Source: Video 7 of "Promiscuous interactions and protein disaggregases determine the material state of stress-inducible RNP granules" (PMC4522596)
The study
The authors examine the material properties and assembly of P bodies and stress granules, using fluorescence microscopy of living cells, chemical treatments and mutants.

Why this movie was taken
To follow a stress granule protein and a misfolding-prone protein in the same living budding yeast cells (Saccharomyces cerevisiae) through a robust heat shock at 46°C and after return to 25°C. Left panel, green: Nrp1-GFP, expressed from its endogenous locus, a stress granule (SG) marker. Middle panel, red: mCherry-tagged mutant luciferase, expressed from a plasmid, a misfolding-prone model protein. Right panel: the cells in transmitted light, unlabelled. Yeast fluorescence images in this study are generally deconvolved maximum projections of 8–14 images. The first frame is labelled "before, 25°C" and the last "recovery, 740 min, 25°C"; the zero point of the clock and the frame interval are not stated. A related still figure used 2 h at 46°C. The scale bar length is not given for the movie (5 µm in the related figure).

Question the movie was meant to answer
How are Nrp1 and mutant luciferase distributed in the cells before, during and after heat shock, and how do the two compare over time?

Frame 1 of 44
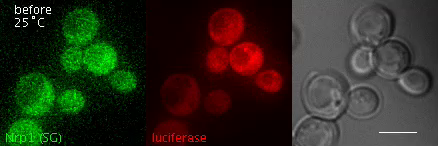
These budding yeast cells are unstressed at 25°C, and both reporters are still spread through the cytoplasm. Nrp1 is an RNA-binding protein that joins stress granules, assemblies of mRNA and protein known from other work to form when translation initiation collapses. Mutant luciferase reports a different problem: its destabilised fold needs chaperones to stay soluble, and when heat unfolds more protein than they can handle, it aggregates. Hsp104, Hsp70 and their partners can later pull such aggregates apart. At 46°C both stresses should arise together, so the experiment asks whether granule protein and misfolded protein gather in the same places, and whether they are cleared together after return to 25°C.

For now, Nrp1 forms no distinct granules; its fine speckle also fills the background, so it is mostly camera noise in a weak signal from an endogenously expressed protein. Luciferase is likewise without compact foci, so protein quality control is apparently coping. It is dimmer in rounded areas, probably vacuoles, which match the large smooth compartments in transmitted light. Luciferase levels differ strongly between cells while Nrp1 varies less, probably because plasmid copy number varies. Smaller cells sit against larger ones, consistent with a growing, budding population.

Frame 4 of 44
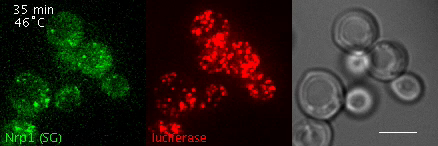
Heat has overwhelmed protein folding faster than it has visibly assembled stress granules. By 15 min at 46°C, luciferase has already collapsed from an even cytoplasmic pool into many separate foci in every cell, including the weak expressers. Its destabilised fold probably unfolds within minutes and sticks together wherever it is, which would explain the scattered nucleation. The foci then brighten and the haze between them thins as more soluble protein is captured, but they have not gathered into one or two large deposits.

Nrp1 lags. At 15 min it is still mostly diffuse, with faint puncta and, in the cell cut off by the edge of the field, a few early clumps; distinct granules are clear by 25 min and persist at 35 min, while much Nrp1 stays dispersed. Granules probably form as halted translation releases mRNA, but they do not form just anywhere. At 25 and 35 min nearly every distinct Nrp1 granule lies on a bright luciferase spot, in upper and lower cells alike, while many luciferase foci carry no visible Nrp1. Misfolded protein may therefore seed or trap Nrp1, although at this resolution mixing and mere contact look the same.

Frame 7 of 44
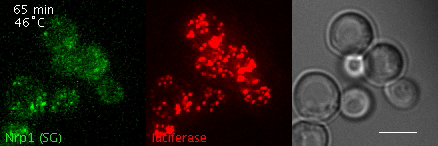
The cells have moved from rapid aggregation to a nearly fixed state. Luciferase foci keep much the same arrangement within each cell from 35 to 65 min, and neither their number nor their total brightness changes much, so capture of soluble protein is almost complete and fusion and clearance are both slow. Such limited movement suggests that the aggregates are solid or trapped in a crowded, stiffened cytoplasm with little active transport. The cells do not visibly grow, consistent with heat-arrested physiology.

Nrp1 granules persist too. They are strongest in the large lower cell and its neighbours, but the upper cells also keep them: the uppermost cell holds one on a luciferase focus at its edge and a patch on the dense luciferase cluster at its base. Total Nrp1 signal fades, probably by bleaching and focus drift, yet granules stand out at least as well against the dimming cytoplasm, so they are not dispersing. Most still sit on individual luciferase foci, so the two assemblies stay together as well as form together. Their amounts are not matched: the upper cells carry intense luciferase clusters but weaker Nrp1 granules, so abundant misfolded protein does not by itself give strong Nrp1 assembly.

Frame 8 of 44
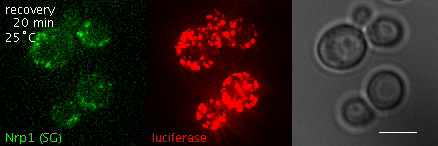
Twenty minutes back at 25°C has not restored the cytoplasm. These are different cells from those at 65 min, so the frames compare states rather than track individual foci. All five cells, including the very small one above the largest, still hold luciferase aggregates, and the two lower cells are the most densely filled: cooling stops further unfolding but does not dissolve what has formed. Disaggregation by Hsp104 and Hsp70 takes ATP and time, and has probably only begun. The aggregates crowd the cell periphery, probably because a large vacuole, seen as a smooth central compartment, confines the cytoplasm to a shell.

Nrp1 granules also persist, and most lie directly on luciferase aggregates: along the same edges in the largest cell, at both ends of its upper neighbour, and on one side of the smaller lower cell. The co-location therefore recurs in new cells and is finer than a shared thin cytoplasm would require. The amounts remain uncoupled: the larger lower cell, most densely filled with luciferase, has only weak Nrp1 granules, while the largest cell's upper neighbour has bright ones alongside fewer aggregates. The smallest cell shows foci of luciferase but no clear Nrp1 granule, perhaps because its signal is dim.

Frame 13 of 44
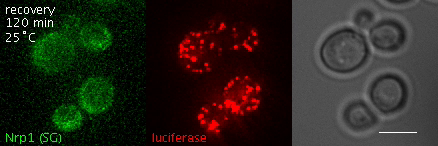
Stress granules are coming apart well before the misfolded luciferase is cleared. In these same cells, Nrp1 granules are still distinct at 40 min, weaken around 60 min and have largely given way to diffuse cytoplasmic Nrp1 by 80 to 100 min. Because the diffuse signal rises as granules fade, bleaching cannot explain their loss; Nrp1 is probably being released, perhaps with some new synthesis. The two smaller cells beside larger neighbours keep brighter Nrp1 patches at 120 min, so dissolution is not complete everywhere.

Luciferase foci thin out gradually, and the largest cell's dense clusters break into separate spots that shift position more from 80 min, suggesting a loosening cytoplasm; in the larger lower cell the pattern hardly moves. Every cell still holds foci, though the smallest one has lost much of its signal. Hsp104 and Hsp70 are probably extracting protein from them, although degradation could contribute, and no clear diffuse pool has returned. The Nrp1 patches that remain still overlap luciferase aggregates, so Nrp1 leaves shared sites while luciferase stays: the two assemblies sit together but do not dissolve as one body. No cell has visibly resumed growth.

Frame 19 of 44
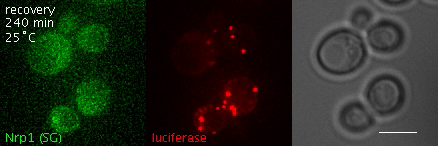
The cells are now clearing misfolded luciferase in earnest, long after most Nrp1 granules dissolved. The largest cell clears fast: its foci have lost about two thirds of their signal by 180 min and are faint remnants by 240 min. The smallest cell above it falls from several foci to about one in the same period. The upper neighbour, which began with fewer aggregates than the largest cell, still holds bright foci, so the number of aggregates does not set the pace. Both lower cells also lag, and they began with the most luciferase for their area, so concentration may matter, along with differences in chaperone capacity.

Small, scattered foci tend to vanish first while compact ones persist, perhaps because they are larger or harder to pull apart. A faint diffuse luciferase signal outlines the clearing cells, consistent with Hsp104-driven release, but it stays weak and dims, so degradation or bleaching may also contribute.

Nrp1's residual patches mostly even out, though the smaller lower cell keeps a brighter area at 240 min, on the same side as its remaining luciferase cluster. In the largest cell a smooth, probably vacuolar, compartment becomes prominent, and Nrp1 and the luciferase remnants lie to one side of it, so that overlap probably reflects displaced cytoplasm. No new buds are visible.

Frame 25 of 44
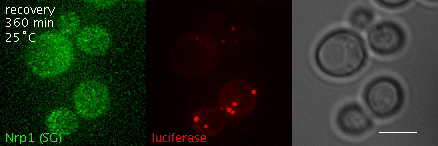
The cells are working through the most resistant luciferase aggregates, well after most Nrp1 has dispersed. The largest cell has lost nearly all its foci by about 300 min, and the smallest cell its last faint one. The upper neighbour's bright foci weaken abruptly between 300 and 320 min and are three faint specks at 360 min. Both lower cells lose small foci but keep several compact bright ones, so the difference in clearance between cells persists. Diffuse luciferase does not rise as foci fade, so released protein is probably degraded, or bleaching masks its return.

The remaining aggregates differ in mobility. The upper neighbour's foci rearrange between frames, and in the larger lower cell a group shifts around near the smaller cell, yet one focus at the opposite edge stays put for the full two hours. It may be tethered or wedged between vacuole and cell cortex.

The smaller lower cell's Nrp1 patch fades slowly: it is still brighter on the luciferase side at 300 min and has largely evened out by 360 min, beside foci that persist. Remaining misfolded protein may delay Nrp1's release or simply mark thicker cytoplasm, but it does not hold Nrp1 in granules indefinitely. No new bud appears.

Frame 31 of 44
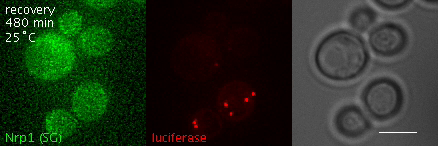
The upper cells have almost finished clearing misfolded luciferase, while the lower cells have stalled. The upper neighbour's last specks fade between about 400 and 440 min, and the largest cell keeps at most one faint, mobile remnant. The larger lower cell's compact, bright foci show no net loss since 380 min, and the smaller lower cell's dim only modestly; their changing counts probably reflect foci meeting, separating or overlapping in projection. These may be aggregates that chaperones find hard to enter, or cells with weaker chaperone capacity.

The larger lower cell's cytoplasm is fluid enough for its inner foci to spread apart, yet its edge focus stays put, strengthening the case for tethering there.

Diffuse Nrp1 rises gradually in the largest cell, by more than the background does, and is brightest on one side at 480 min, when the small cell above it is also brighter. Bleaching cannot produce a rise, so new synthesis is probable, though focus may contribute. The bright region is broad, probably cytoplasm beside a rearranging vacuole rather than a new granule. No new bud appears, but the small cell above the largest one, unchanged in size for most of recovery, is just beginning to widen.

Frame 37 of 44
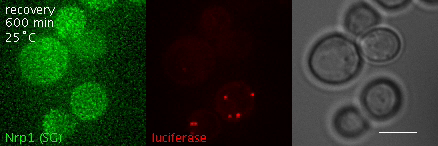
Growth has resumed in the upper group. The small cell above the largest one enlarges steadily from 480 to 600 min, by about half in width, and the upper neighbour it touches shifts away as if pushed. It is a small cell or bud that has been present since the start of recovery, when it already carried luciferase foci, so it was not spared aggregates; it had cleared them hours before growth resumed. It may be a daughter of the largest cell, though no neck is resolved. It now contains diffuse Nrp1 and increasingly visible diffuse luciferase, but no clear foci. New luciferase is probably being made and kept soluble, a sign that protein folding capacity has recovered, although a thicker cell in better focus would also look brighter.

The largest cell's outline also widens slightly. Its Nrp1 evens out by about 540 min, and its luciferase remnant is faint and intermittent. The lower cells keep a few compact foci and do not visibly grow. Their inner foci still rearrange while the edge focus stays put. Persistent aggregates may hold them back, but the aggregate-free upper neighbour shows no clear growth either, so clearance alone is not enough.

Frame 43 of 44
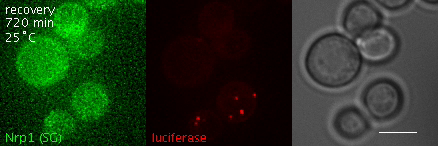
Growth continues in the two cells that cleared most of their aggregates. The largest cell's outline widens progressively from 600 to 720 min in both Nrp1 and transmitted light, by roughly a tenth in diameter, while the lower cells in the same field change little. Its diffuse Nrp1 per area stays about level above the rising background, so a growing cell that does not dilute the protein is probably making more of it. The small cell above it also keeps enlarging until about 700 min, more slowly than before. A mother usually swells little while feeding a bud, so the two may have separated, or may never have been mother and daughter. The upper neighbour drifts out of focus without clear growth, perhaps displaced by the expanding cells around it.

The largest cell's faint luciferase remnant appears on different sides of the cell from frame to frame and barely shows at 720 min, so it moves freely and does not prevent growth. The lower cells neither enlarge clearly nor lose their bright foci, although these dim somewhat. Their inner foci keep rearranging around the fixed edge focus, so fluid cytoplasm alone does not ensure clearance. Nrp1 stays diffuse beside these aggregates, supporting the view that lasting misfolded deposits do not sustain stress granules.

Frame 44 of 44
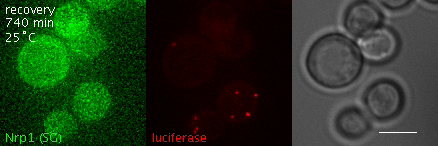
The cells end the movie with stress granules gone but some misfolded protein still aggregated. Little changes over these last 20 min: Nrp1 stays diffuse in every cell, and no cell clearly enlarges or buds further. The largest cell's luciferase remnant is distinct again, now at the edge away from its neighbours, so its near-absence at 720 min was probably movement out of focus rather than clearance. The larger lower cell keeps its four foci, with the inner ones shifting and the edge focus fixed, and the smaller lower cell's foci move apart without being lost.

Over the whole movie, luciferase aggregated first and cleared last, whereas Nrp1 granules appeared later and mostly dissolved within about two hours of cooling. During heat and early recovery most Nrp1 granules sat on luciferase foci, so misfolded protein may help seed, trap or harden them, although heat could also drive both to the same sites. Their disassembly separates: Nrp1 leaves while luciferase stays. Persistent foci probably reflect limited disaggregation, which this movie cannot test without a chaperone mutant.

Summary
In unstressed cells, Nrp1 and mutant luciferase are dispersed through the cytoplasm. Heat at 46°C unfolds luciferase faster than chaperones can cope, and many aggregates are present by 15 min. Nrp1 granules, probably built around mRNA released from halted translation, become distinct by 25 min, vary in strength between cells, and mostly form on luciferase foci. From 35 to 65 min both patterns stay nearly fixed, and luciferase does not gather into one deposit.

Recovery is shown in different cells. At 20 min back at 25°C they hold both assemblies, still largely co-located. Nrp1 mostly disperses by 80–120 min, with a last patch fading between about 240 and 360 min. Luciferase clears over hours, probably through Hsp104 and Hsp70: the smallest cell and the largest cell by about 300 min, apart from a remnant in the latter, the upper neighbour by about 440 min, and the lower cells incompletely even at 740 min. The small cell, present with foci since 20 min of recovery, enlarges from about 460 to 700 min, and the largest cell also widens.

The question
The movie answers most of this. Both proteins are diffuse before heat (frame 1), luciferase aggregates before distinct Nrp1 granules appear (frames 2–4), and Nrp1 disperses while luciferase foci remain (frames 8–19, and to frame 44). During heat about nine in ten of the strongest Nrp1 granules lie on the brightest fifth of luciferase pixels, and about seven to eight in ten do at 20–40 min of recovery, against two in ten by chance; shifting one image removes the match. Late luciferase foci carry no Nrp1, so signal leaking between channels does not explain it. In the study's glucose starvation movie, Nrp1 and luciferase foci remain separate, so shared cytoplasm does not force overlap. Nrp1 granule strength does not follow luciferase load. The movie cannot show whether misfolded protein seeds granules, and the change of cells between 65 min of heat and recovery breaks the tracking of individual assemblies. In the study's chaperone-mutant movie, Nrp1 granules outlast the wild-type ones when Hsp104 is missing, as reported for heat-induced stress granules elsewhere (PMC8153170), so the same machinery probably acts on both assemblies, but faster on Nrp1.

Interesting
1. Cells in one field clear luciferase at very different rates. The number of aggregates does not predict the order, since the largest cell starts with many and clears early, but the two lower cells, which never finish, start with the most luciferase for their area. Concentration, chaperone capacity, cell age or aggregate hardness may differ. The variation is clear, its cause is not. Imaging tagged Hsp104 with luciferase in many cells, and inhibiting Hsp104 with guanidine during recovery, would test it.

2. In the larger lower cell, one edge focus stays put for hours while inner foci rearrange. It may be tethered to the cortex or an organelle, or wedged beside the vacuole. I am fairly sure of the immobility, unsure of tethering. Vacuole, mitochondrial and ER markers with fast tracking would separate these.

3. Growth and clearance are only loosely linked. The small upper cell and the largest cell enlarge after clearing most foci, yet the cleared upper neighbour shows no clear growth. Heat damage or cell-cycle arrest may limit it. Confidence is moderate, from few cells. Longer tracking with bud-neck and translation reporters, with and without luciferase, would help.

